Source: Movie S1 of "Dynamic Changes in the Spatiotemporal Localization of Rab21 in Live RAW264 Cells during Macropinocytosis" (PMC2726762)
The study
The authors use live-cell imaging of cultured mouse RAW264 macrophages to ask whether the small GTPase Rab21 is involved in macropinocytosis, the bulk uptake of fluid. In this process, actin-driven membrane ruffles at the cell surface can form circular, cup-shaped ruffles that close into large fluid-filled vacuoles (macropinosomes, 0.2–5 µm).

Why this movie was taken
It is the basic description of wild-type Rab21 in these cells. The cell expresses Rab21 fused to GFP and was serum-starved for 2 h, then stimulated with the growth factor M-CSF to enhance macropinocytosis; whether the recording includes the moment of addition is not stated. Left panel ("Phase"): phase contrast, showing cell shape, ruffles and vacuoles. Right panel ("GFP-Rab21"): widefield epifluorescence of the same field in greyscale, where brighter means more GFP-Rab21. Images were taken 10 s apart; many frames in the file are repeats. No clock or scale bar is visible in the first and last frames.

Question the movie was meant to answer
Where is GFP-Rab21 in the cell during macropinocytosis, and does its distribution relate to the ruffles or vacuoles seen in phase contrast, and if so, when?

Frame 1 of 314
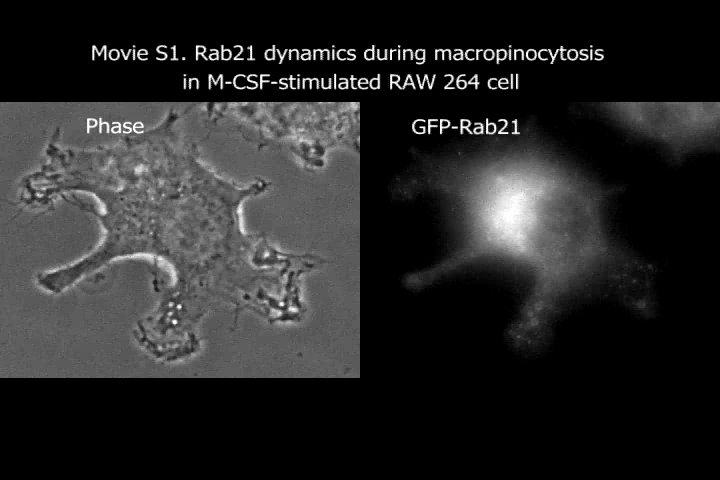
The macrophage is already ruffling, with its macropinocytic machinery concentrated at the ends of its broad protrusions. Three of these lobes end in dark, folded margins, while the slender process has a smoother tip, and concave, quiet edges lie between them. In macrophages, M-CSF receptor signalling through PI3-kinase and Rac drives actin to push up such folds. Some curl into cups that seal around medium, and the resulting macropinosomes then lose their actin, exchange Rab proteins and phosphoinositides, and move inward to shrink or fuse with endosomes and lysosomes [PMC4310286]. Rab21, a member of the Rab5 subfamily found on early endosomes [PMC12162657], binds membranes in its GTP-bound form, so its arrival on a vacuole would mark a step in that sequence.

At present, most GFP-Rab21 lies in a pool beside the dimmer, oval nucleus, probably endosomes and Golgi-region membranes plus cytosolic protein; cell thickness adds to this brightness in widefield. Fainter puncta, some possibly small rings, occupy the lower and lower-right lobes. In the lower lobe four phase-bright vesicles sit just behind the ruffle, plausibly recent macropinosomes, and three of them coincide with Rab21 spots while the fourth does not, so Rab21 already distinguishes between neighbouring vesicles. The ruffles themselves show no strong Rab21 enrichment. One frame cannot date these vesicles or show whether Rab21 joins before or after closure; following single cups will test that.

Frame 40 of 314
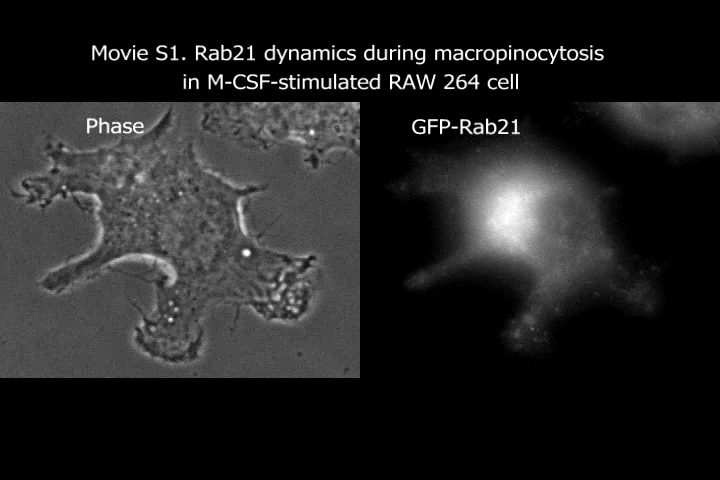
The macrophage turns a ruffle into a macropinosome at the base of its lower-right lobe and then begins to load Rab21 onto it. A dark, folded cup there contracts around a pale centre, its walls thin away, and within about 40 s a single phase-bright vacuole remains, rounding up as it stays near its birthplace. This fits cup closure followed by loss of the surrounding actin coat, after which tension would round the vacuole, though phase contrast cannot time the sealing. Farther out in the same lobe, the coarse folds give way to a cluster of pale, rounded compartments, some probably new vacuoles and others still open pockets between ruffles.

GFP-Rab21 shows no enrichment on the cup or on the vacuole as it first rounds, but in the last few images a compact Rab21 spot builds up exactly on it, roughly 30 s after it became discrete. Recruitment therefore follows cup formation for this vacuole, although a weak earlier coat could be lost in widefield haze. In the lower lobe, Rab21 puncta persist and several sit on the phase-bright vesicles there.

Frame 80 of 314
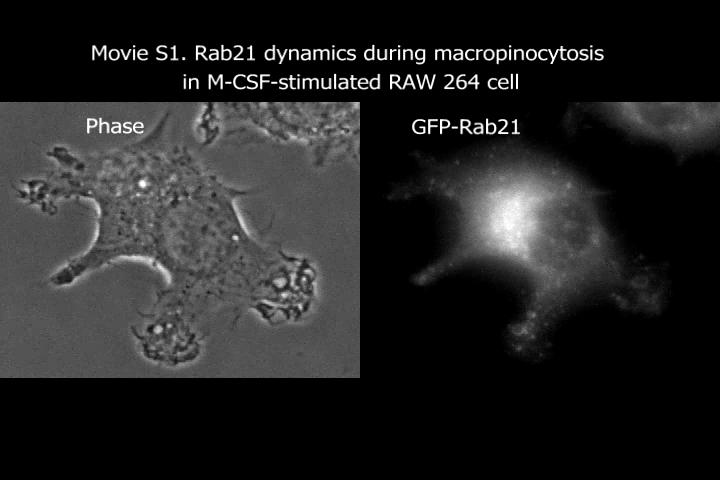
The macrophage carries Rab21 on several macropinosomes at once, strongest on the vacuole whose birth was seen. That vacuole, at the base of the lower-right lobe, moves toward the nucleus and loses about half its projected area while its Rab21 spot brightens and travels with it, peaking in the second half of the interval. Shrinkage probably reflects loss of ions and water, which in macrophages helps membrane to bud off [PMC9203271], and it may concentrate the Rab21 that remains.

Farther out in that lobe, the many small pale compartments give way to fewer, larger ones, through fusion or renewed cup closure. The largest carries a distinct Rab21 ring around a darker lumen almost as soon as it becomes a discrete oval, so any lag after closure is too short to resolve here. In the lower lobe, a new round vacuole forms beside a group of Rab21 puncta and gains a patchy Rab21 border, perhaps delivered by docking Rab21-positive endosomes or recruited from the cytosol. The dark ruffles around both remain without comparable enrichment. Focus also sharpens midway, so part of the apparent rise may be better visibility, though the match with individual vacuoles supports real recruitment.

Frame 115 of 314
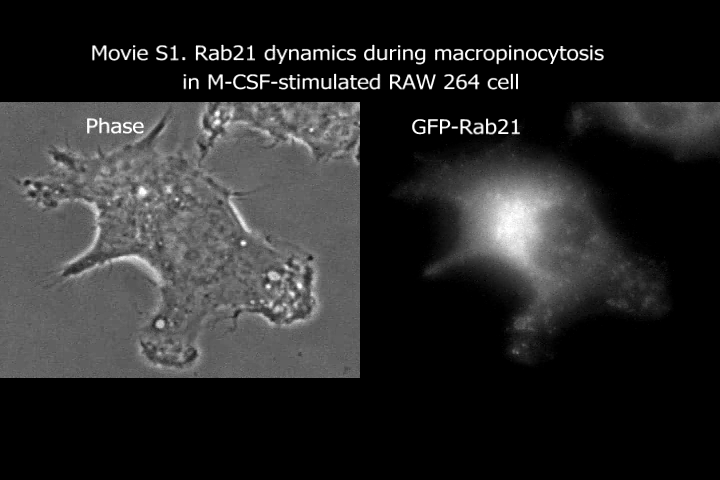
The macrophage now strips Rab21 from two macropinosomes while a third keeps loading, so the association is transient and each vacuole runs on its own schedule. The small vacuole followed since its birth stays phase-bright near the nucleus, but its Rab21 spot fades into the background by the end, about 160 s after it appeared. The large vacuole in the lower-right lobe loses its Rab21 ring as well, late in the interval and while still at full size, so shrinkage is not required for Rab21 to leave. Probably Rab21 is inactivated and extracted from these membranes, or passes into carriers that bud from them.

The lower lobe's macropinosome does the opposite. Its patchy border becomes a more continuous Rab21 ring around the round, phase-bright vacuole, as the dark folds retreat to an arc at the lobe's tip and leave the vacuole in smoother cytoplasm. Because this ring stays strong, defocus cannot explain the losses nearby, although focus does soften at the very end. In the lower-right lobe, coarse folds give way to a cluster of discrete round vacuoles inside a smoother margin, consistent with several cups having closed. The remaining ruffle arcs still lack comparable Rab21.

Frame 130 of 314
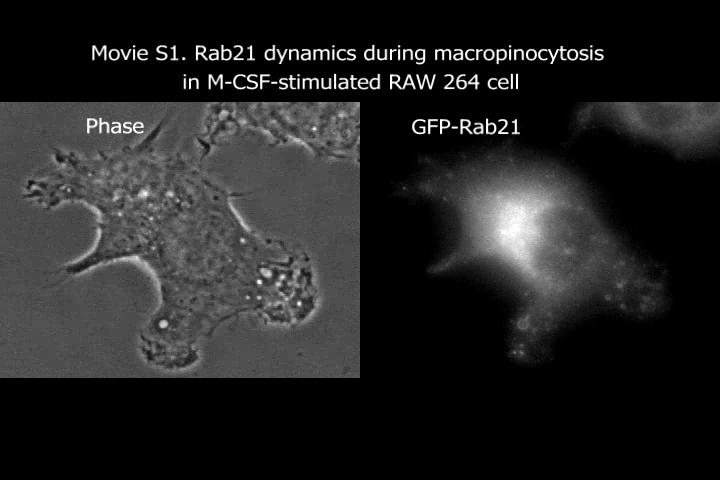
The macrophage starts a new bout of ruffling while its existing macropinosomes carry on maturing, so the two processes run separately in the same lobe. The lower lobe spreads and rounds out, and its folded margin broadens mostly late in the interval, so the earlier quieting was only a pause. Dark linear folds also appear on the nuclear side of the lower-right vacuole cluster, probably from fresh actin assembly under continuing M-CSF signalling. Neither ruffle shows a matching Rab21 band.

Behind the lower ruffle, the round macropinosome persists at similar size with a thin Rab21 ring around a slightly darker centre, as expected for protein on the limiting membrane and not in the enclosed fluid. In the lower-right lobe the largest vacuole stays big and phase-bright but remains without Rab21, appearing as a dim gap in the Rab21 image, while smaller vacuoles beside it carry distinct rings and spots. Because rings and puncta sharpen together across the cell, refocusing probably explains much of their clarity, yet it does not restore a ring on the large vacuole, which supports its earlier loss.

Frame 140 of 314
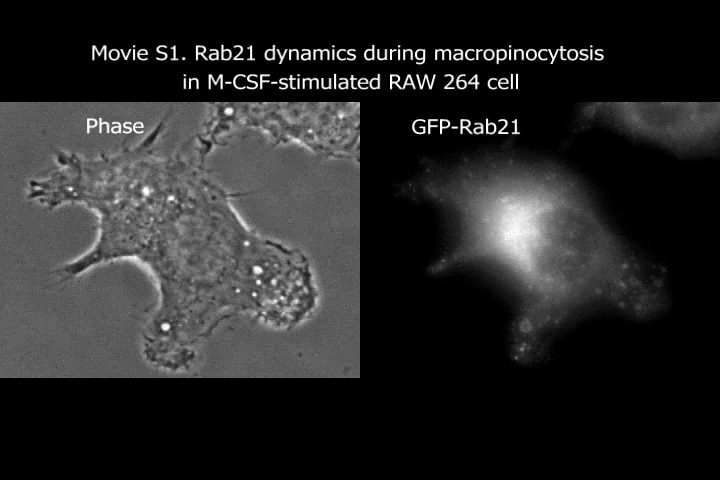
The macrophage's lower-right lobe spreads and calms, and its newest fold ends without making an obvious macropinosome. The dark fold on the nuclear side of the vacuole cluster shifts outward, first bowing into an arc and then lying as a thin line along the lobe's upper margin. Its actin-supported membrane probably flattened back into the edge, as many ruffles do without sealing a cup. The largest vacuole behind it, irregular before, becomes more compact, and its neighbours stand out as separate round compartments, consistent with fluid loss and rounding, though clearing of the overlying folds also helps.

In the lower lobe, the tip ruffle shrinks somewhat while the macropinosome stays put and keeps its Rab21 ring, so Rab21 remains on this vacuole rather than passing over it briefly. Rab21 puncta and small rings in the lower-right lobe look softer, probably from focus, so Rab21 loss there cannot be inferred.

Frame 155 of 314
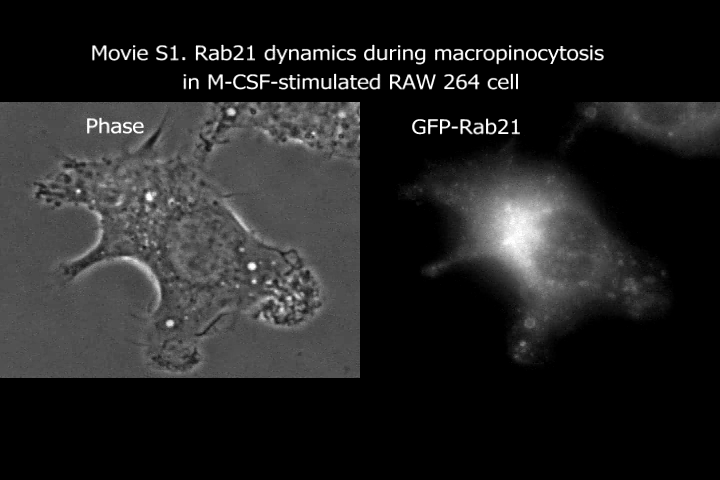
The lower lobe's macropinosome now matures by shrinking while keeping its Rab21. The phase-bright vacuole becomes smaller and moves slightly toward the nucleus, and its Rab21 ring tightens from a loose, uneven outline into a compact, nearly continuous circle. This fits fluid loss combined with membrane removal, which could concentrate the Rab21 left behind, although sharper focus in the last frames also crispens the ring.

In the lower-right lobe, the thin margin fold bends into a dark loop and coarse folds or pockets return, probably through new actin assembly. The brightest vacuole, which has already lost its Rab21 ring, moves inward, shrinks and leaves the cluster; a single bright Rab21 spot hugs its side, probably a small endosome or a carrier that budded from it. Rab21 rings and puncta gather at the cluster's nuclear side, perhaps as neighbouring vacuoles and endosomes dock or fuse. The loop has no Rab21 counterpart. In the neighbouring macrophage, a round phase-bright vacuole carries a Rab21 ring throughout, faint at first and sharper by the end, so the association is not peculiar to one cell; refocusing may explain the sharpening.

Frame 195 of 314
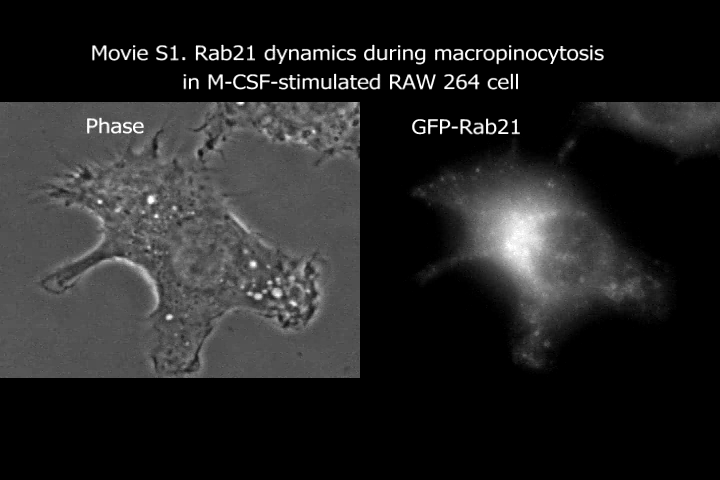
The lower lobe's macropinosome now begins to lose its Rab21, after carrying it for well over four minutes, far longer than the vacuoles that lost it earlier. Its ring stays strong while the phase-bright vacuole shrinks to about half its earlier projected area, then weakens and becomes patchy over the last 20-30 s; by the end a small vacuole remains with only a broken trace. Nearby Rab21 puncta remain visible, so defocus alone is unlikely to explain the loss. Probably Rab21 is inactivated and released from the membrane, or leaves in removed tubules, as the vacuole matures toward a later endosomal identity, though no late marker is shown here.

Meanwhile the lower-right lobe moves from making cups to processing their products. Its coarse folds resolve into discrete round vacuoles, and Rab21 rings and puncta crowd among those nearer the nucleus, consistent with loading onto a younger cohort. The lower tip also loses much of its folded ruffle, while the upper-left end becomes spiky, probably through filopodia or retraction fibres, with small Rab21 puncta behind its edge.

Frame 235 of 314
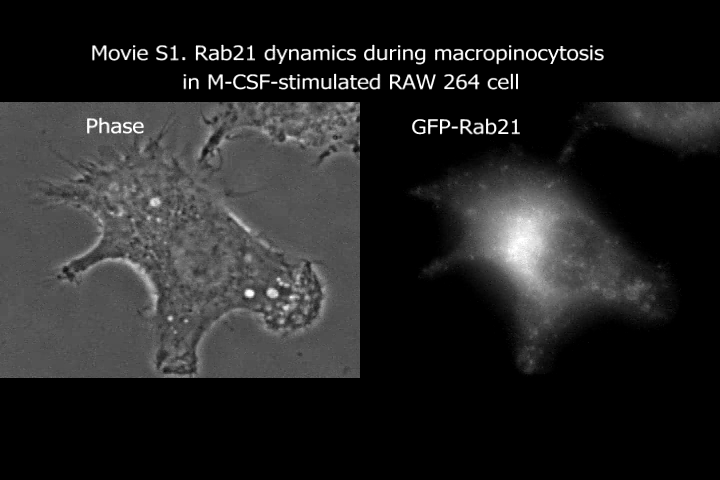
The macrophage now consolidates its lower-right macropinosomes into fewer, larger vacuoles that carry Rab21. A crowded chain of irregular phase-bright compartments near the lobe's base resolves into two round vacuoles with a small one docked against the inner one for most of the interval. In the last step, within 10 s, the docked vacuole disappears and its partner widens, which is best explained by fusion, though movement out of focus cannot be excluded. Rab21 outlines change in step, from clumped, overlapping arcs to two separate rings matching the large vacuoles. This second cohort supports loading of Rab21 after cup formation, and fusion between Rab21-bearing vacuoles would fit the early-endosomal tethering role reported for Rab21 elsewhere [PMC12162657]. Bright spots and short projections on the rings could be docking endosomes or membrane leaving in tubules. Smaller Rab21 rings and puncta also appear farther out, while the folded lobe margin still has no matching Rab21 band.

The older, Rab21-free vacuole nearer the nucleus dims in phase contrast, consistent with fluid loss or a drift out of focus. In the lower lobe the last trace of ring disappears within the first images and only small vesicles remain. The lower lobe narrows and the slender process shortens, so membrane activity elsewhere shifts toward retraction while the lower-right lobe keeps processing vacuoles.

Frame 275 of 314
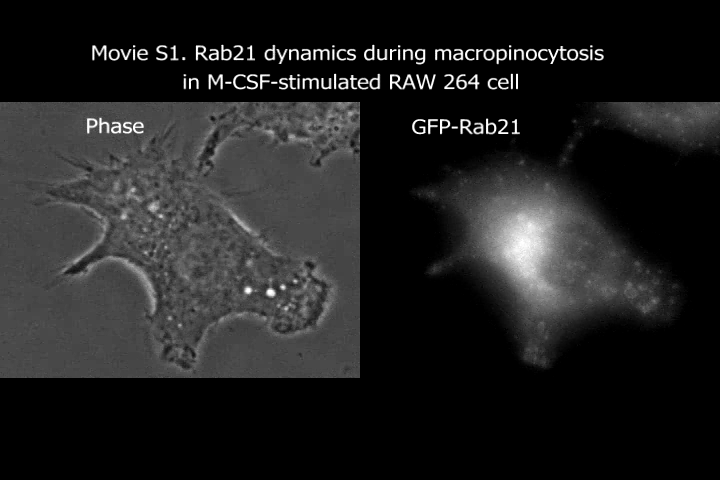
The second cohort of macropinosomes shrinks while still wearing Rab21. The two round vacuoles at the base of the lower-right lobe keep clear Rab21 rings as each loses roughly 40% of its projected area and becomes a compact phase-bright body. As in the lower lobe earlier, shrinkage starts well before Rab21 leaves, so fluid loss and membrane removal proceed on a Rab21-positive membrane. Only in the last image does the ring on the vacuole nearer the nucleus turn hazy, with its signal still above the surroundings; its neighbour keeps a distinct, beaded ring with a bright spot attached.

Farther out in the same lobe, smaller phase-bright bodies also carry small Rab21 rings, and clumped Rab21 outlines open into a larger, beaded figure around paler compartments, probably younger vacuoles still loading Rab21 or fusing.

The lower tip folds again and the slender process extends fine spikes, yet neither the new folds nor the lower-right margin shows a continuous Rab21 band.

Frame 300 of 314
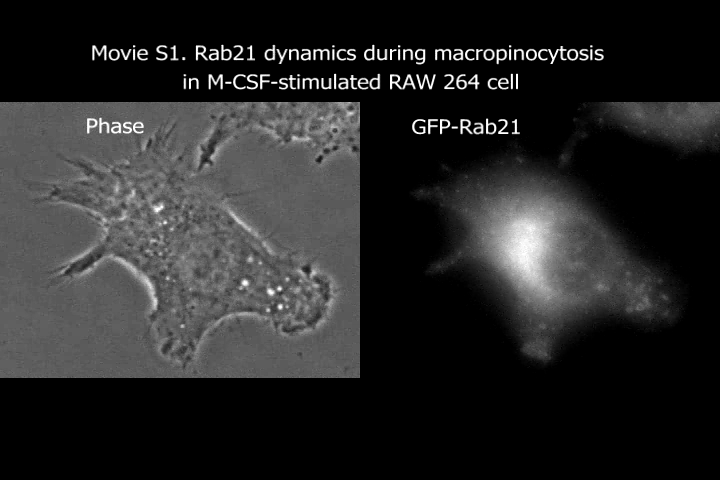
The second cohort now completes its cycle: both large macropinosomes of the lower-right lobe lose Rab21 after they have shrunk. The one nearer the nucleus goes first, its hazy ring sinking to background within about 20-30 s, and its neighbour follows about 10-20 s later, while both stay compact and phase-bright. Rab21 rings and puncta on smaller bodies farther out remain visible, so the losses are not simply defocus, although focus is soft by the end. Probably Rab21 is inactivated or removed in small carriers. In keeping with the second idea, a tiny vesicle that appears beside the inner vacuole carries a bright Rab21 spot, but whether it budded from the vacuole or arrived from elsewhere is not visible.

Irregular pale compartments near the lobe's base give way to small, compact phase-bright bodies, consistent with fluid loss and membrane removal, and the beaded Rab21 outline there breaks up into smaller rings and puncta among them. The inner vacuole first approaches its neighbour, then turns back toward the nucleus without fusing. Its reversal suggests opposing microtubule motors, and proximity alone evidently does not ensure fusion.

At the folded lower tip, GFP-Rab21 becomes a hazy patch rather than lines following the folds; thicker cytoplasm could explain this, so it is weak evidence for ruffle recruitment.

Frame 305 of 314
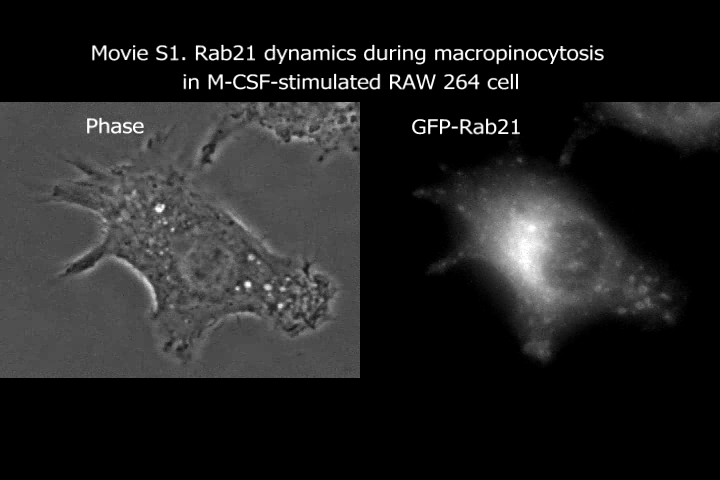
The macrophage's younger macropinosomes remain small and compact, and Rab21 has not left the lobe that is processing them. In this single 10 s step the phase-bright bodies of the lower-right lobe shift only slightly and none visibly enlarges. With sharper focus, discrete Rab21 puncta and a few small rings stand out on the outer bodies, so the earlier softness should not be read as Rab21 loss there. Their sharpening is not evidence of new recruitment either, because the nuclear outline and puncta across the cell clear at the same time.

The two older, larger vacuoles still have no distinct Rab21 ring despite the better focus, which strengthens the case that they lost Rab21 as they matured. The tiny vesicle beside the inner one separates slightly and takes the bright Rab21 spot with it, so that spot belongs to the vesicle and not to the vacuole.

The lobe's outer margin becomes more coarsely folded, suggesting continued actin-driven ruffling, yet Rab21 there remains punctate and does not follow the folds. The lower tip keeps its hazy Rab21 patch, still of uncertain origin.

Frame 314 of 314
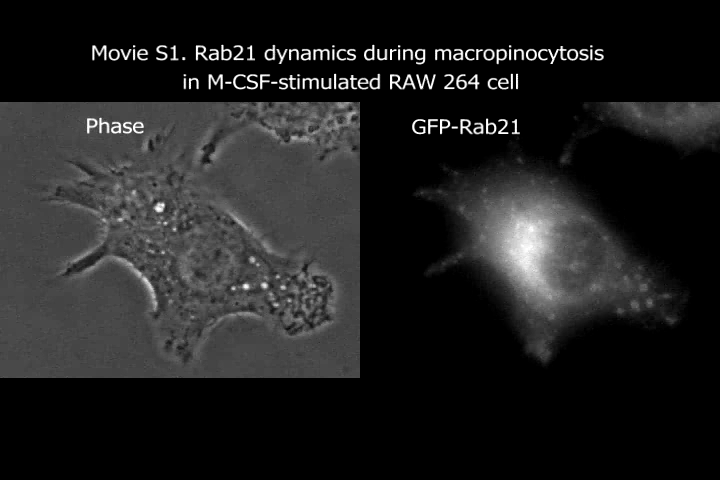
The macrophage is still processing its younger macropinosomes as the recording ends, and no large new cup visibly closes. In this last 10 s step, small phase-bright bodies in the lower-right lobe shift toward the nucleus; one dims and shrinks, consistent with continued fluid loss or a change of focus. The tiny vesicle beside the older inner vacuole moves farther than its neighbour, suggesting separate motor-driven transport.

Rab21 resolves from crowded puncta into several small rings or ring-like spots in that lobe, so some compact compartments still carry it. The two older vacuoles lack rings, and the bright spot beside the inner one travels with the tiny vesicle. The outer folds stay coarse without a matching Rab21 band, and the lower tip's haze weakens while its folds remain, which further weakens the case for ruffle recruitment.

Overall, Rab21 joins macropinosomes around or soon after they become discrete vacuoles, stays for roughly 100 to 280 s, and leaves, usually after most of the shrinkage but in one case before it. This movie shows that timing, but cannot establish whether Rab21 is required.

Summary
M-CSF signalling, known to act through PI3-kinase and Rac, drives actin ruffles that fold into cups and seal around medium. This movie follows the resulting macropinosomes as they gain Rab21, shrink and lose it again. Each image is shown for about five frames, so the 314 frames hold 63 images and span about 10 min.

The macrophage was already ruffling at frame 1. A cup in its lower-right lobe became a vacuole by about frame 20, gained a Rab21 spot from about frame 35, shrank as it moved inward, and lost Rab21 by frame 115. A large vacuole in the same lobe wore a ring from about frame 57 to 105 and lost it while still large. A lower-lobe macropinosome gained a patchy border by frame 80 and a clear ring by frame 115, which tightened as the vacuole shrank (frame 155) and was lost by about frame 200. A second cohort carried rings by frame 235, compacted with them, and lost them between frames 280 and 302. One small vacuole probably fused with a larger one at frame 235. By frame 314, smaller compartments still carried Rab21 rings, while ruffling continued at the lobe margins.

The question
GFP-Rab21 lies in a juxtanuclear pool, in scattered puncta and, transiently, on the membranes of macropinosomes. It relates to vacuoles rather than ruffles: folds had no matching Rab21 band. On the one vacuole followed from its cup, Rab21 appeared about 30 s after the vacuole became discrete; on others the lag was too short to resolve. It then stayed for about 100 to 280 s. Five vacuoles show the loss, and a neighbouring macrophage shows a ring too.

The movie answers where clearly and when partly. Sealing is not directly visible, no early or late marker is shown, and focus drift and widefield haze could hide weak ruffle signal. In a companion two-colour movie, a Rab7 ring follows Rab21 on a macropinosome, which supports an early-stage role. None of this tests whether Rab21 is required.

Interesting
1. Macropinosomes in one cell keep Rab21 for very different times, about 100 s, 160 s and 280 s for the first three, so each probably times its own maturation, perhaps through local phosphoinositides or Rab regulators. Fairly sure of the spread, unsure of the cause. Test: trace Rab21, Rab5, Rab7 and a PI3P probe on single vacuoles, aligned to closure timed with a fluid dye.

2. Rab21 loss and shrinkage can be uncoupled: most vacuoles shrank while coated, but the large lower-right one lost its ring first and shrank afterwards (frames 105–155). In macrophages, shrinkage depends on sodium and chloride exit and helps vesicles bud [PMC9203271]. A tiny vesicle bearing Rab21 also appears beside a vacuole that has just lost it (frames 290–314), perhaps a carrier removing Rab21 or simply an endosome. Moderate confidence in the uncoupling, low in the carrier. Test: block the ion exit channels and ask whether Rab21 still leaves; image sorting nexins with Rab21 by confocal or lattice light-sheet.

3. Rab21 puncta occupy slender protrusions, including a row along the neighbour's thin process (frame 275). In other cells Rab21 takes part in integrin endocytosis [PMC12162657], so these may be adhesion-receptor carriers working alongside macropinosome maturation. The puncta are fairly clear; their identity is a guess. Test: co-image labelled β1 integrin, and compare retraction and adhesion after Rab21 knockdown.

